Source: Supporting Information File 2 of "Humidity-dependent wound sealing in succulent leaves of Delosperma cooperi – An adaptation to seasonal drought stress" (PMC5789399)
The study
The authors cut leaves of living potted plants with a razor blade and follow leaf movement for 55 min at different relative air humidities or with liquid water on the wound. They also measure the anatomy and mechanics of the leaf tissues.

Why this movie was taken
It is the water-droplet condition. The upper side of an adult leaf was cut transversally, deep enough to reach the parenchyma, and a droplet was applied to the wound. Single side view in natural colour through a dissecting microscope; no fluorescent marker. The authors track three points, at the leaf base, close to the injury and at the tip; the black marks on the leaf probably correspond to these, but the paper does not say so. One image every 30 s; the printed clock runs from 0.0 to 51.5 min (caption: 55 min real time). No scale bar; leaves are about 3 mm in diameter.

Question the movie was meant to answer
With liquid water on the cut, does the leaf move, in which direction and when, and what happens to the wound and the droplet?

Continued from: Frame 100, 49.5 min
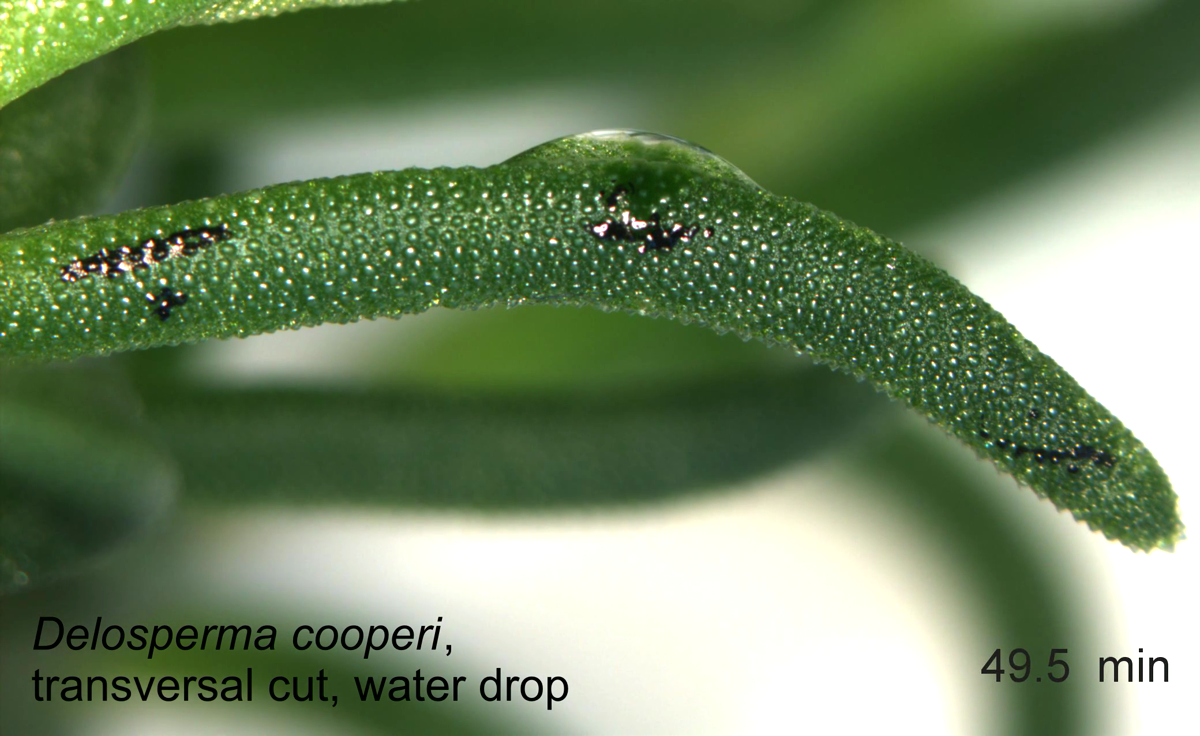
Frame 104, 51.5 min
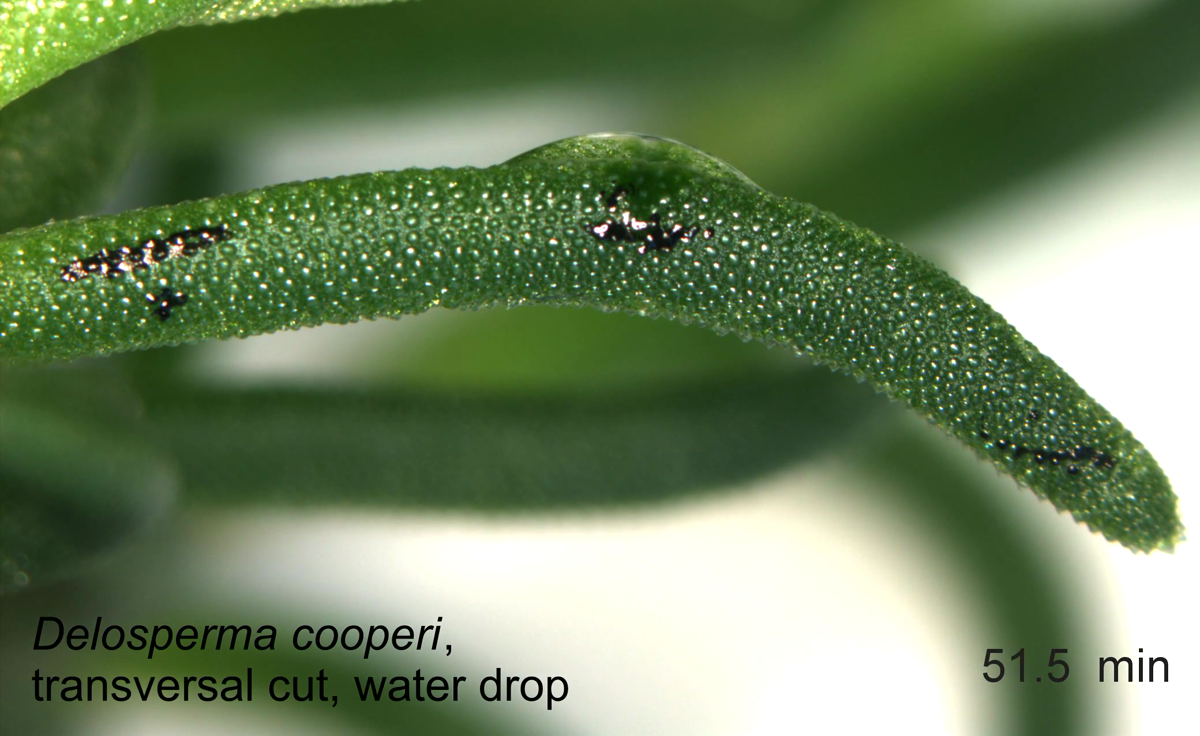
The wounded leaf shows no clear further bend in these last two minutes. Its base, wound and tip marks hold their places, and any sinking of the tip is barely above the measuring error. This interval is less than a third as long as the earlier ones, so the stillness fits the slowing already seen but cannot prove that the parenchyma has reached water balance. The droplet thins only slightly, with its edge still pinned, and the wound stays wet to the end.

Over the whole movie, the outer leaf has turned about 4 degrees away from its cut relative to the base-to-wound stretch, mostly between about 17 and 37 min, and has shown no lasting bend toward it. The pivot is the wound: across it the highest visible flank rows have spread by nearly 3% and the lowest have closed by 3 to 4%, while both levels shortened by about 1% in the uncut leaf toward the base. That argues against drying shrinkage while the wound is wet. A companion leaf cut the same way at about 20% humidity turned 11 to 12 degrees the opposite way, lifting its tip against gravity as its cut narrowed. Water thus probably changes the direction of the response, though these are two different leaves. Swelling of exposed parenchyma against the intact lower side is the likely drive; stress release and creep may contribute. The cut's upper edges stay hidden, so its gape is only inferred from the flank. The rounded surface beads indicate a leaf that remains turgid.

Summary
A *Delosperma* leaf is a turgid water store whose soft parenchyma presses outward against the epidermis and vascular strands. Cutting the upper side removes part of that restraint and exposes parenchyma to the droplet. In the first 10 min the leaf mostly drifted with its shoot, but the flank at the cut was already opening: upper bead rows spread across it while lower rows closed up. The outer leaf straightened and appeared up to 2% shorter over about the first 17 min, which hid much of this at the tip. From about 17 to 37 min the outer leaf turned downward, away from the cut, at roughly a degree per 6.5 min, then at less than half that rate, and was barely moving in the last 2 min. From first to last frame, the outer leaf turned down by about 4.7°. The base-to-wound stretch also tilted by about 0.8°, so the net bend is about 4°, pivoting at the cut. Release of stored stress may start the opening; probably the wetted parenchyma then absorbed water and swelled along the upper side, with the lower tissues acting as the hinge. Creep could contribute. The droplet sank steadily to about two fifths of its height, its edges largely pinned. The beads stayed rounded, so the leaf appears turgid.

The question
Largely answered for movement. The leaf bends away from the wound, with no lasting bend toward it. Comparing 0.0, 10.5 and 30.0 min shows the slow start and then the bend; 43.0 and 51.5 min show it slowing. A companion leaf cut the same way at about 20% humidity, without water, did the opposite: its outer part turned 11 to 12° up toward the cut over about 40 min as the cut narrowed. This argues against net drying shrinkage on the wetted upper side and suggests that water reverses the response, though each condition is one leaf. The droplet persistently loses height but still wets the wound region at the end. Its loss cannot be divided between uptake and evaporation. What happens to the wound is partly answered: the visible flank spreads by nearly 3% across the cut on its upper side and shortens by 3 to 4% lower down, so the cut is not sealing there, but water and refraction hide its upper edges. The cause of the bend stays open, because swelling, stress release and creep were not separated.

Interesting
1. The wound flank opens fastest in the first 10 to 17 min, before the tip visibly sinks, while the outer leaf straightens (0.0, 4.0 and 17.0 min). Cutting may release stored tissue stress first and swelling may take over later; a swing of the leaf in depth could produce part of the apparent straightening and shortening. Moderate confidence in the opening, low in its cause. Film from two sides, and compare water with an isotonic osmoticum and with oil from the moment of cutting.

2. The outer leaf's turn is gradual and slows while water remains. This may reflect water moving through successive cell layers toward a new balance, or viscoelastic settling. The dry leaf lifts its tip instead, so sagging is not the inevitable result of a cut, but gravity could still help a wet leaf to droop. Moderate confidence in the timing, low in the cause. Repeat with the leaf inverted to reverse gravity's effect.

3. The droplet stays pinned on the beaded epidermis as it shrinks, and the low green hump at the end is probably skin seen refracted through the remaining water, not swollen tissue, because its outline is the water surface running to the old droplet edges. The bulging bladder cells may hold water over a wound and prolong its wetting. Fairly sure of the pinning, unsure of its benefit. Compare droplets on intact leaves and on leaves with the beads removed, using dyed water to trace uptake.

